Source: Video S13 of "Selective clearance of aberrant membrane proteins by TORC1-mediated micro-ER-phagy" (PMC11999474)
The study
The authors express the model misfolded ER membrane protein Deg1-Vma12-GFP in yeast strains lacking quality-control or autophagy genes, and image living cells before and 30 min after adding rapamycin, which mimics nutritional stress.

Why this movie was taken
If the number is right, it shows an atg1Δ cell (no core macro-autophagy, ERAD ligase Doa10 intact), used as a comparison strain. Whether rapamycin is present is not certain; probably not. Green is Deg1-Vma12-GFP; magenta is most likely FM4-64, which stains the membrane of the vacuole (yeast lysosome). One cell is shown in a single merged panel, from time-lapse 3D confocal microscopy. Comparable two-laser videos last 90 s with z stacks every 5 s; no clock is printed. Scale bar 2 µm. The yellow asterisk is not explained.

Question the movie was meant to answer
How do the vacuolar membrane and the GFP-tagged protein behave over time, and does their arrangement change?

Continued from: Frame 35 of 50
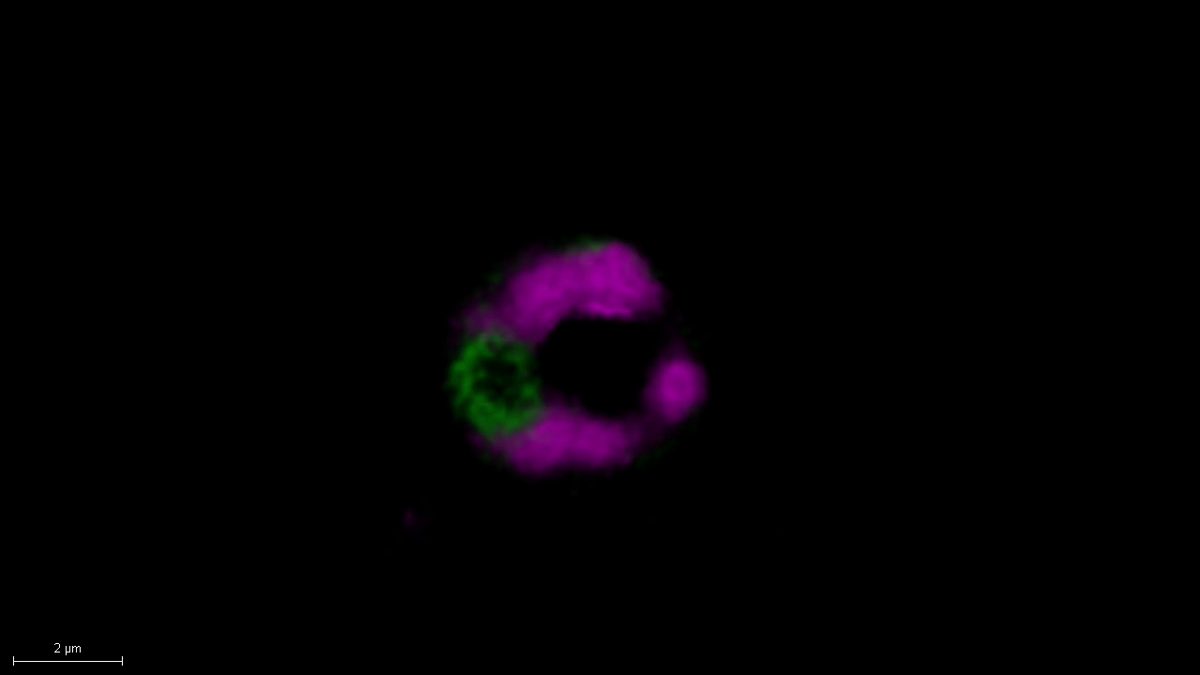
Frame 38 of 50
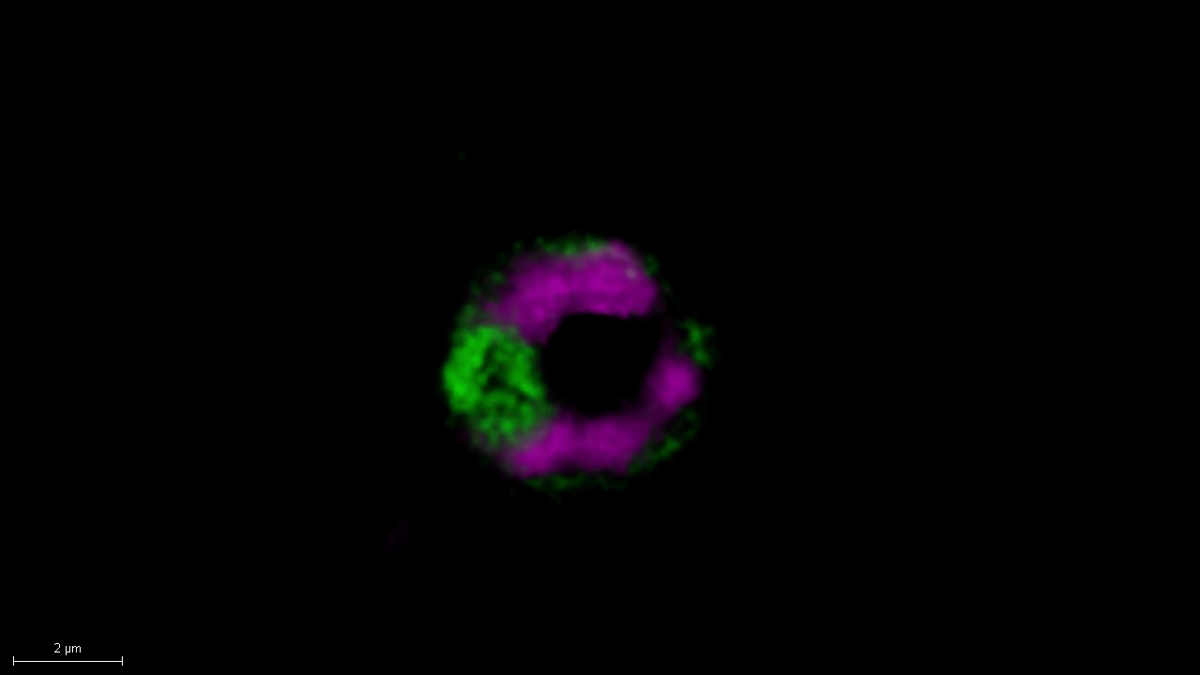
The reporter has again stayed in the ER: Deg1-Vma12-GFP brightens strongly in the nuclear envelope and reappears as cortical ER patches outside the vacuole, including beside the spot opposite the nucleus. Another joint recovery, probably within seconds, argues that the last fade was not proteasomal or vacuolar clearance. The nucleus looks more filled, with only an irregular dim cleft, probably because more envelope above and below the nucleoplasm is being detected.

The vacuole keeps its contact with the nucleus, and a broader band of probable FM4-64 signal joins the spot to the neighbouring arc. The spot has lost its rounded outline and dimmer centre, so the separate lobe or endosome I reopened becomes less likely than a bulge of the same vacuole. The lumen-facing streak fades again.

A tiny point of GFP overlaps the far end of the opposite arc. It could be ER lying over the vacuole, or noise; with the lumen still GFP-free, it does not show uptake.

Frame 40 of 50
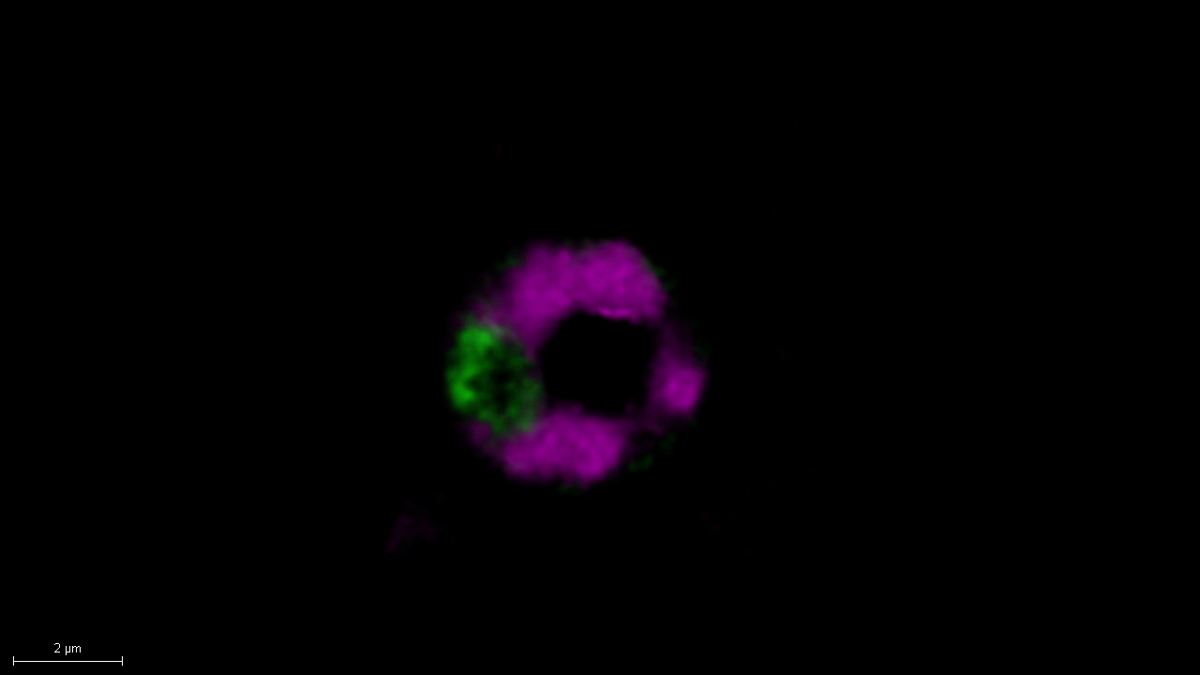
The nucleus and vacuole stay pressed together while the Deg1-Vma12-GFP signal falls again, this time unevenly. The envelope keeps most of its signal on the face against the cell edge, dims toward the vacuole, and the cortical ER almost vanishes. Selective removal of envelope at the vacuole contact could look like this, but the lumen remains GFP-free and no piece of envelope enters it. More likely, the outer face stays detectable because nuclear envelope and cortical ER overlap there, as in earlier reversible dips.

The probable FM4-64 arcs thicken as GFP falls. The bridge from the spot to the arc beside the nucleus thins to a wisp, while a faint veil now runs from the spot toward the opposite arc. Weak links on both sides favour a bulge of one vacuole, although blur could join neighbours. The lumen-facing streak returns at its old site, consistent with a standing fold. The tiny GFP point on the opposite arc is gone, so it was probably noise or passing ER, not captured cargo.

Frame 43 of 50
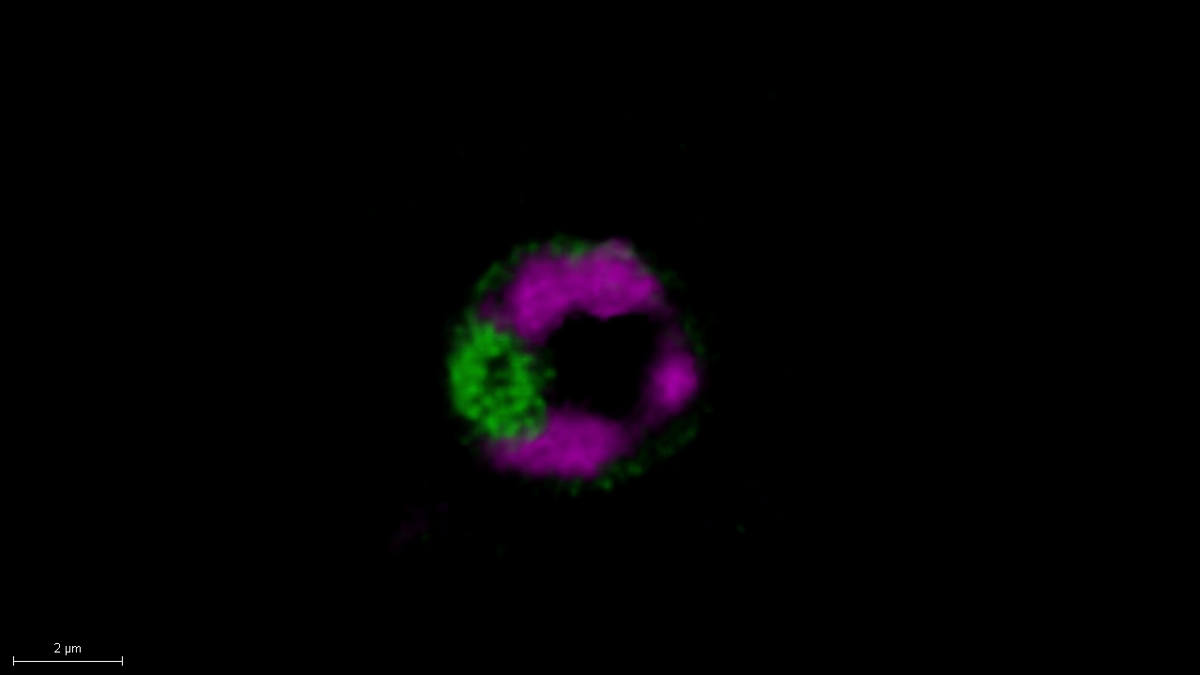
The nuclear envelope facing the vacuole had not been removed. Deg1-Vma12-GFP returns there as well as on the outer face, again forming a thick ring around a small dim nucleoplasm. Cortical ER reappears around much of the cell at the same time, probably within seconds, so the uneven dip is best read as another detection or sampling change rather than local uptake or Doa10-dependent degradation.

A faint nub of GFP now projects from the envelope toward the presumed lumen. Microautophagy could begin this way, but no vacuolar membrane visibly surrounds the nub, and the earlier bulges here did not persist.

The vacuole keeps its place against the nucleus. Probable FM4-64 signal again bridges the spot and the arc beside the nucleus, favouring a bulge of one vacuole. On the opposite arc, a small inward point replaces the streak, perhaps the same fold seen at another depth. GFP over that arc's outer edge is probably overlapping cortical ER, as before.

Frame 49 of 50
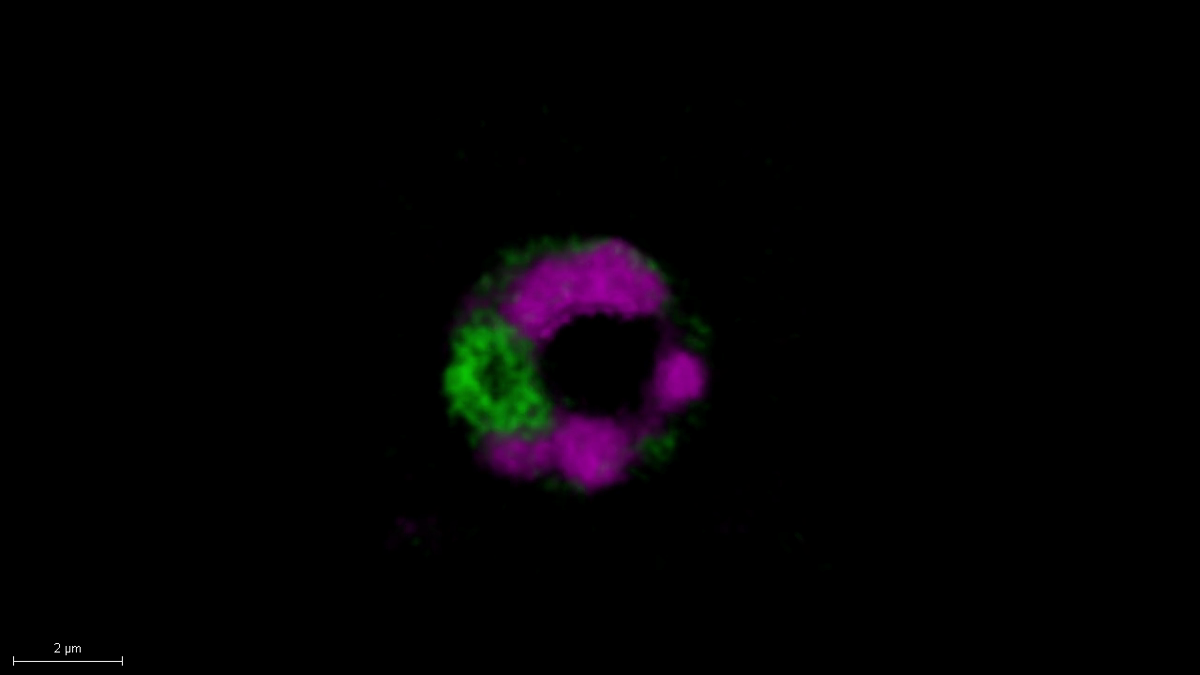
The cell nears the end of the movie much as it began: the vacuole holds the nucleus against its side, and the misfolded reporter remains in the ER. The nub of nuclear envelope first blurs into a trace of probable FM4-64 signal at the lumen's edge and then goes, leaving Deg1-Vma12-GFP as a closed ring around dim nucleoplasm, so another possible microautophagy start fails to progress. A barely detectable GFP speck lies at the lumen's edge near the envelope, too faint to call captured cargo. The cortical ER gathers into patches, one outside the gap between the vacuolar spot and the arc beside the nucleus.

That arc changes most. Within one 5 s step its far part swells to about 1.5 µm thick and bulges toward the cortex, and a smaller lobe is set apart at its nuclear end; both remain in the next stack. This division lies nearly 1 µm closer to the nucleus than the earlier seam, so the boundary is not fixed: abutting lobes that shift or turn in depth fit better than one standing fold. A faint bridge still reaches the spot.

The ER and vacuole thus keep their arrangement, with no resolved uptake. If this is atg1Δ without rapamycin, that fits a cell not visibly engaging microautophagy, but 85 s is too short to exclude slow or rare uptake.

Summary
This yeast cell holds Deg1-Vma12-GFP, a misfolded membrane protein, in its ER: the nuclear envelope and the cortical ER under the plasma membrane. From other work, Doa10 marks it for the proteasome, and the vacuole is a second route. The movie holds 18 successive z stacks, each shown for two or three frames; a rotating view of the same cell prints 0, 5 and 10 s for the first three, so the stacks span about 85 s if that interval holds.

Throughout, the nucleus lies against what is probably the vacuole, around a GFP-free space taken as its lumen. The reporter dims and recovers in both ER domains: low at frame 10 (15 s), high at 13 (20 s), lowest at 26 (45 s), high at 38 (65 s), uneven at 40 (70 s), restored by 43 (75 s). Recovery within 5 s is too fast for synthesis and GFP maturation, so the dips are probably detection or sampling changes. The recovered level is about a quarter lower at the end than at 10 s, which bleaching could explain. Small envelope bulges at frames 13, 29 and 43 do not persist. Probable FM4-64 arcs broaden, narrow and split into lobes; at frame 46 (80 s) the arc beside the nucleus swells and divides at a new place. The overall layout is essentially unchanged.

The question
Partly answered. The overall arrangement does not change: frames 1, 13, 26, 38 and 49 all show the nuclear envelope beside the vacuolar signal, cortical ER outside it when detectable, and no clear GFP inside the presumed lumen. In another cell of the study GFP visibly fills that lumen, so a large delivery would have been seen. The vacuolar signal changes locally, with a seam at frames 15–21, 26 and 38, a different division at 46–49, and a variable bridge to the spot opposite the nucleus. Vacuolar signal already lies around the nucleus's outer face at the start, but no ER is seen being newly wrapped or taken up. This fits an atg1Δ cell without rapamycin, but strain, treatment and dye are unconfirmed. One cell over about 85 s cannot exclude slow or rare uptake, and the intensity swings prevent any measure of degradation.

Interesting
1. With the reporter hidden (0–10 s), the probable FM4-64 signal continues around the nucleus's outer face, and no membrane is resolved between nucleus and dark space, unlike a comparison cell with a thin membrane there. The nucleus may sit in a vacuolar cup, or the contact membrane may stain poorly. The arcs are also about 1 µm thick, too thick for one membrane, so they may be curved membrane seen through depth or packed lobes. Vph1-mCherry with the lumen dye CMAC would show what the dark space is.

2. The arc beside the nucleus splits repeatedly at one site (frames 15–21, 26, 38), then nearly 1 µm closer to the nucleus (46–49). Abutting lobes that shift or turn are moderately likely; repeated fission and fusion is less so. Faster, higher-resolution stacks, with a lumenal dye bleached in one lobe, would test whether the lobes are continuous.

3. The nuclear envelope makes brief bulges toward the presumed lumen. They could be abortive starts of microautophagy at the nucleus–vacuole junction, but confidence is low: noise could produce them, and efficient nuclear microautophagy needs core autophagy genes (PMC3386919), whereas uptake of ER whorls does not (PMC4163648). Tagging Nvj1, comparing nvj1Δ and ATG1 cells, and imaging before and after rapamycin would test whether bulges arise at the junction and progress.

